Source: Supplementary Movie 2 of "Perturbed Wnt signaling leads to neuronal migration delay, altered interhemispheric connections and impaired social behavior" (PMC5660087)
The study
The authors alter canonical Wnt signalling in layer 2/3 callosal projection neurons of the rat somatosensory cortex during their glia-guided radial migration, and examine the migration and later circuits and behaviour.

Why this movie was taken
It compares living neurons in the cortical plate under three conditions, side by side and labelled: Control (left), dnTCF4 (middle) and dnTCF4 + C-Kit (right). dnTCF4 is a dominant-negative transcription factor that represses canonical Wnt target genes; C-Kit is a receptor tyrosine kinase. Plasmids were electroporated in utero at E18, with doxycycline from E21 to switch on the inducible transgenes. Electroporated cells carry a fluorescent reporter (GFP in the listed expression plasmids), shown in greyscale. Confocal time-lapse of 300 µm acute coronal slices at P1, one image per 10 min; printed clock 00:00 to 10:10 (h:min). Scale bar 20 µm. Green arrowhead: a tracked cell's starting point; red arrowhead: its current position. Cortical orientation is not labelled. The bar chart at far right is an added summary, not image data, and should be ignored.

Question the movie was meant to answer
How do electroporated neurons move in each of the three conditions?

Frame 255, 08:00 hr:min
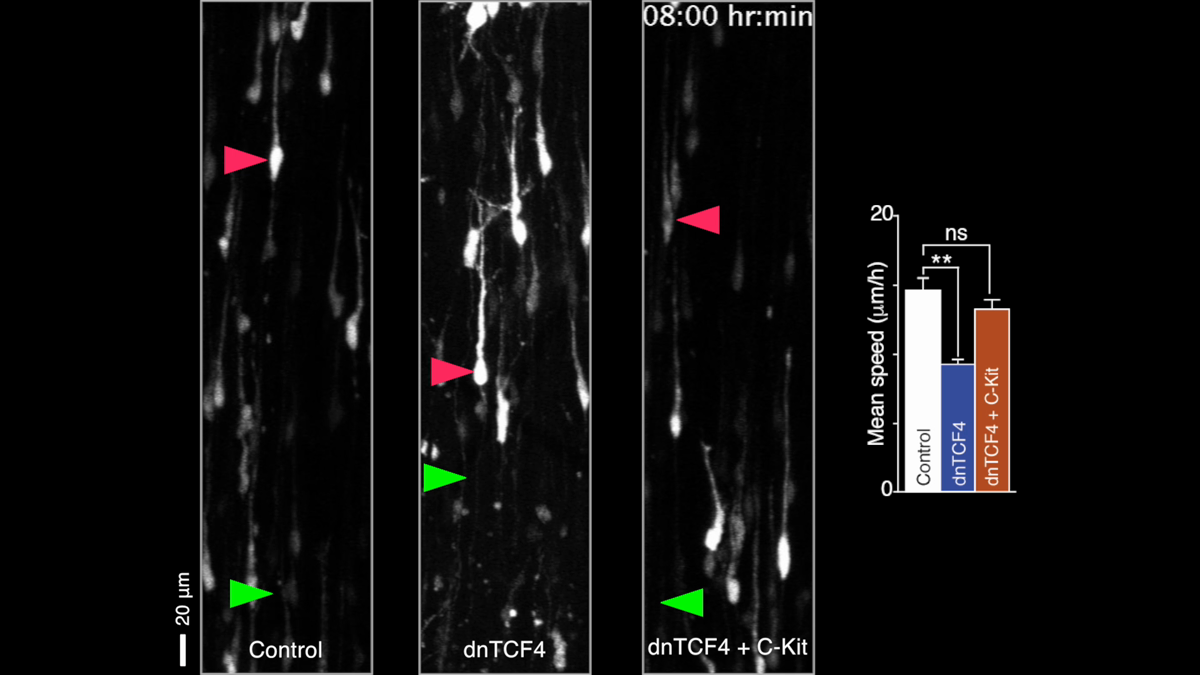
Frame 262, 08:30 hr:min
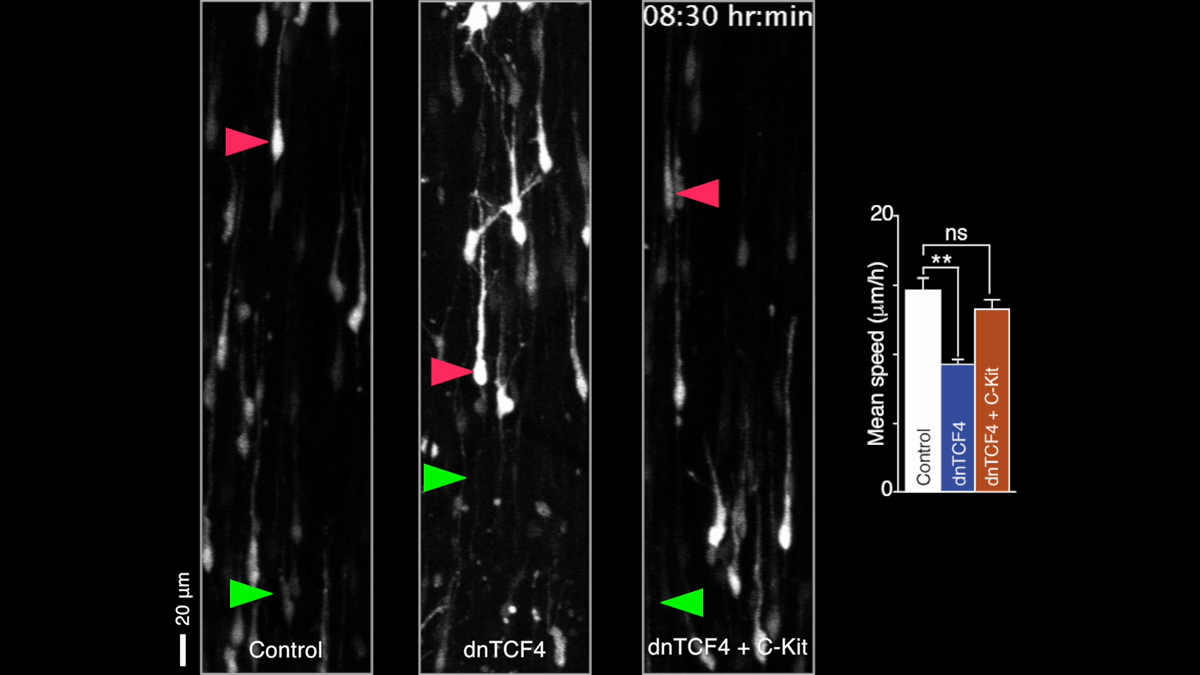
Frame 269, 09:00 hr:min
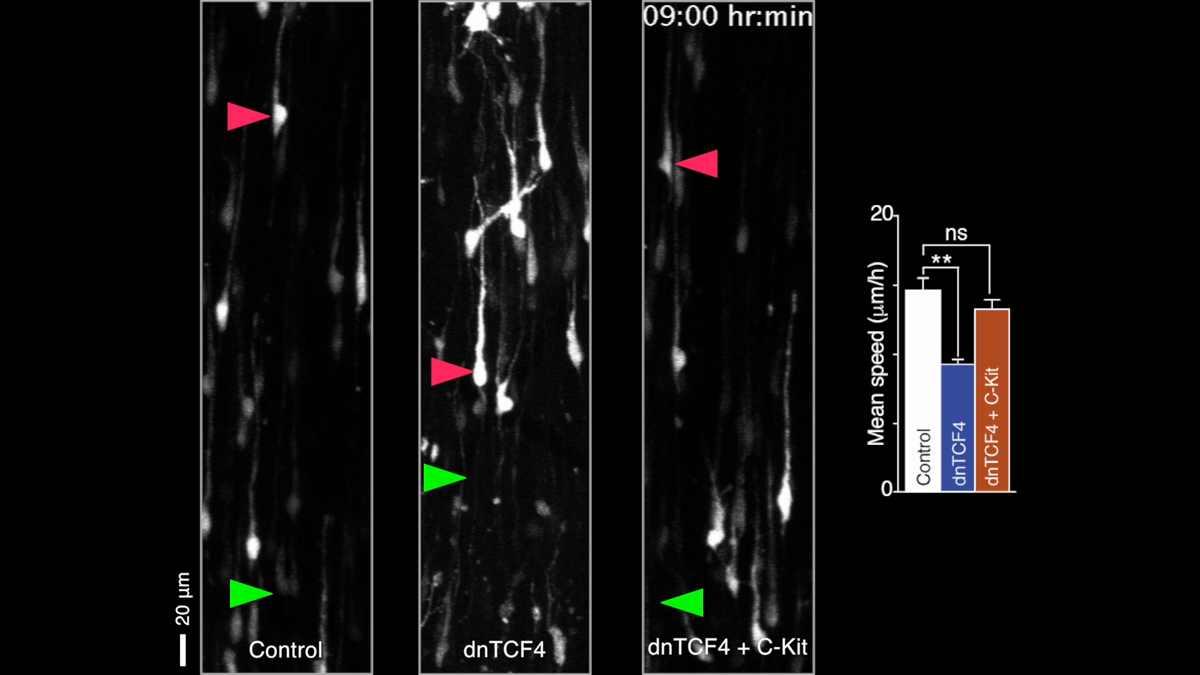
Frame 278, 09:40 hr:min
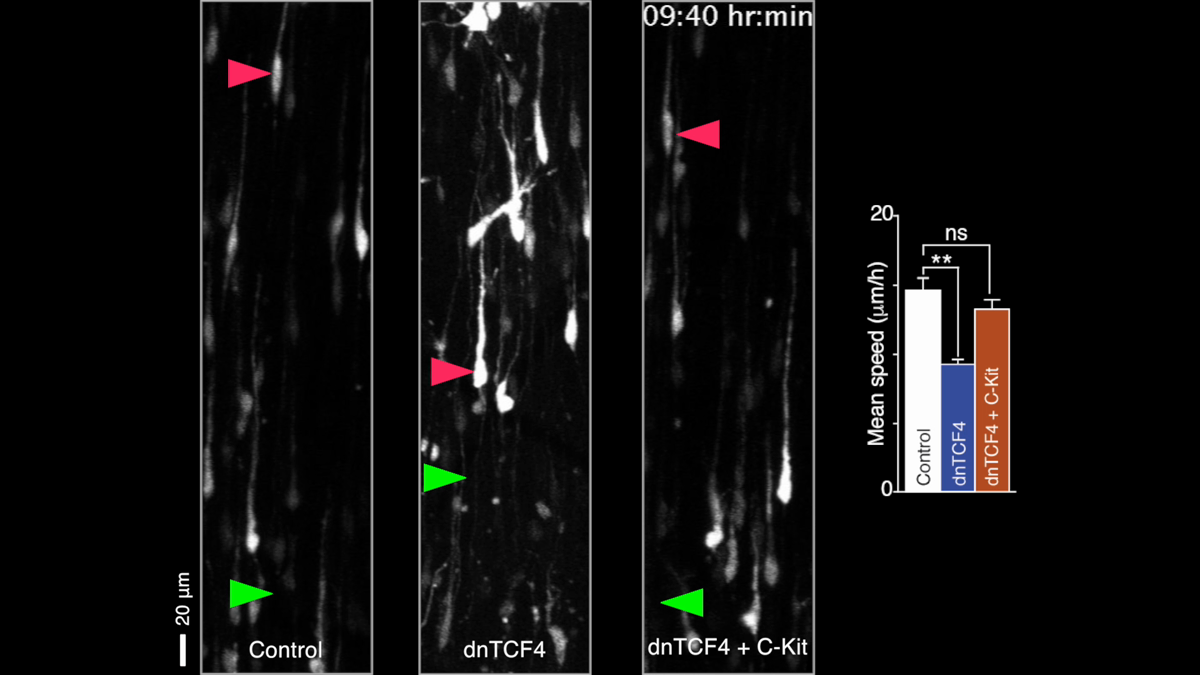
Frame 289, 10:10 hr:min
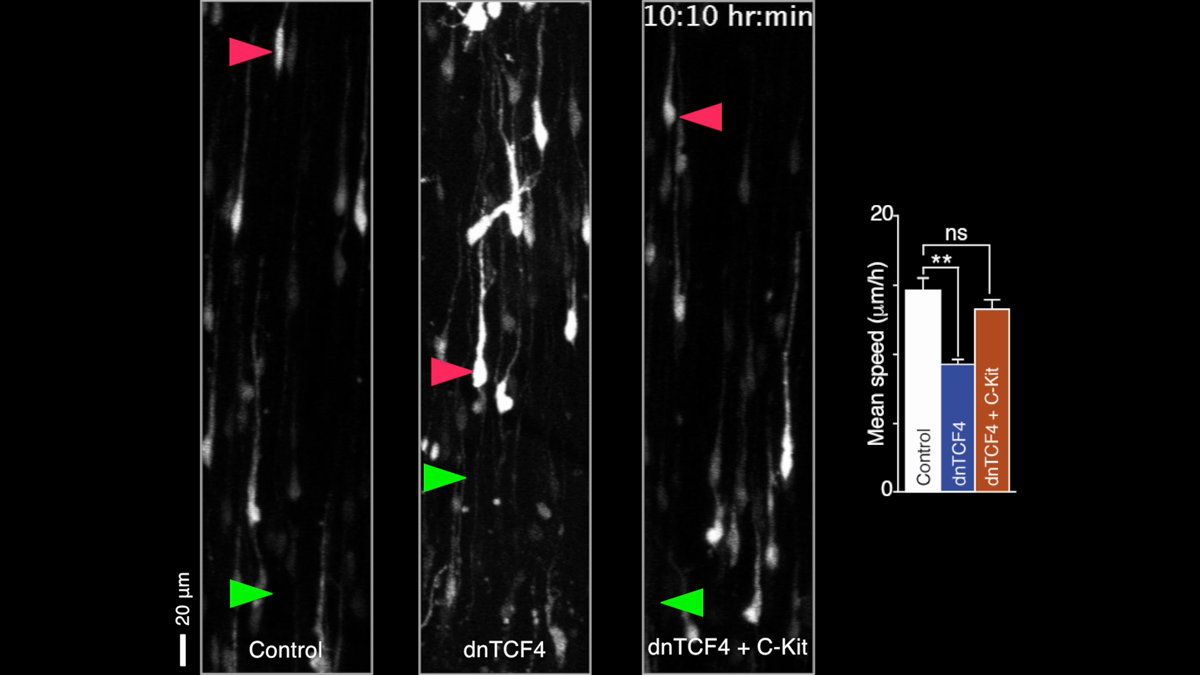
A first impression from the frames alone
A repressed neuron replaces its radial axis with a stout oblique process, and its soma then tilts into it. Seen: the cell is bipolar and radial early on and blunt by about 06:20. From about 07:50 it grows a thin oblique process, which is thick by 08:30. By 09:40 soma and process form one tilted rod as the rear draws in. Nothing this stout crosses the radial axis in the control or C-Kit fields. Inference: the cell may have lost glial guidance and be translocating tangentially, or it may be starting dendrite-like growth before reaching its layer. The rear drawing in favours force acting along the new axis rather than simple sprouting. It is one cell, and overlap hides the far end of the process.

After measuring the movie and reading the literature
Stalled neuron swaps upright process for slanted one
In one of seven filmed Wnt-repressed rat brain neurons looked at, the cell stopped climbing, lost its upright front process and leaned into a thick slanted process, which may belong partly to the neighbouring neuron it crosses.

The decisive tests are missing: the movie cannot show who owns the slanted process, where the nucleus goes, whether glial contact is lost, or how often controls do the same. What follows is one cell, 1 of 7 dnTCF4 cells viewed, and 0 of 3 in the other two movies viewed.

Seen: the cell begins as an ordinary bipolar radial neuron. From about 05:40 to 07:10 its rear holds within 2 px. Signal from its upright process just above the soma then falls to background between frames 244 and 257. In that interval an oblique process appears, brightens about four-fold (frames 246-257) and keeps thickening. The body swings from about 6 to about 39 degrees off vertical while its rear draws in by about 28 px. The tracked neuron beside it stays upright and still, so slice drift is unlikely. Saturation exaggerates the thickness.

Against a strong reading: the process meets a second bright neuron at a swollen branch point, is brightest there at first, and appears along the gap almost at once. I cannot tell which cell it grew from. The body angle had drifted earlier, from +11 to -5 degrees, and the body moves only about 4 px sideways. A ridge detector reads 478 px at the end of the dnTCF4 field against at most 37 in control and 99 in C-Kit, but it missed a control cell with a downward oblique process, and the control field has far fewer bright pixels. Specificity to dnTCF4 is therefore not established.

Inferred: the tilt and rear retraction along the process make the left cell's participation likely, about 75%. I read it as leading-process turnover in a paused cell. The paper reports the ingredients in dnTCF4 cells: inverted processes, pauses of at least 100 minutes, and gaps from radial fibres. It says misoriented cells stay parallel to the radial scaffold. This cell would be an individual exception to that population statement, not a contradiction. Figure 1c appears to show the same field but ends at 450 minutes, just before the process thickens.

Off-axis leading processes are known after Ezh2 knockdown and in ferret cortex. What is left as new is one live example of replacement. Tangential migration is not shown, and early dendrite-like growth is not excluded. The next step is brightness-matched counts of process angle in live control, dnTCF4 and rescued cells, with multicolour labelling and marked glia, nuclei and Golgi.

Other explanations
(a) The process is wholly or mainly a branch of the right-hand neighbour, or a composite of two cells. For: its node swells from about f237, it already has side branches, and early signal is brightest there. Against: does not explain the left cell's tilt and rear retraction on the same axis. About 25%.
(b) Early dendrite-like differentiation or ordinary polarity change in a stalled cell, unrelated to dnTCF4. For: branched spur; branched neighbour; off-axis processes also occur on a control and a C-Kit cell. Against: rear retraction. Not separable here without markers and counts. About 25%; may overlap with the best explanation.
(c) Movement guided by contact with the neighbour. Contact is only apparent, in projection. About 10%.
(d) Drift, slice damage or saturation as the whole cause. Neighbours are stable and upright; saturation changes width, not angle. Under 5%.

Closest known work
Nearest: PMC5660087 (source, opened): same cells and manipulation, inverted and unstable leading processes. Left as new: one live example of an oblique replacement with the body tilting into it, ownership unproven.
PMC4620455 (opened passages): Ezh2 knockdown gives leading processes deviating from radial, including an 'oblique' class, in sections; different gene; no live replacement sequence in the passages read.
PMC7527468 (review, opened passages): branched leading processes less parallel to radial fibres, linked to lateral dispersion, mainly ferret and less in mouse; no Wnt loss.
PMC4109311 (opened passages): Gsk3 loss blocks radial migration and misorients basal dendrites, reported independent of Wnt/beta-catenin.
PMC8243374 (search opening only, not opened): BAF loss perturbs radial migration in a Wnt-dependent way.

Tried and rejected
Growth direction from a kymograph and onset times: unresolved. Scale-bar measurement: failed, black patch. Tangential translocation: not shown, sideways shift is a few px. Absence in controls: weak, because the detector misses dim processes and the control field is sparser. Eight literature searches found no report of this exact event; one, on connexins and gap junctions, was off-target. Not run: viewing Movies 1 and 5, and a brightness-matched count of cells per condition.

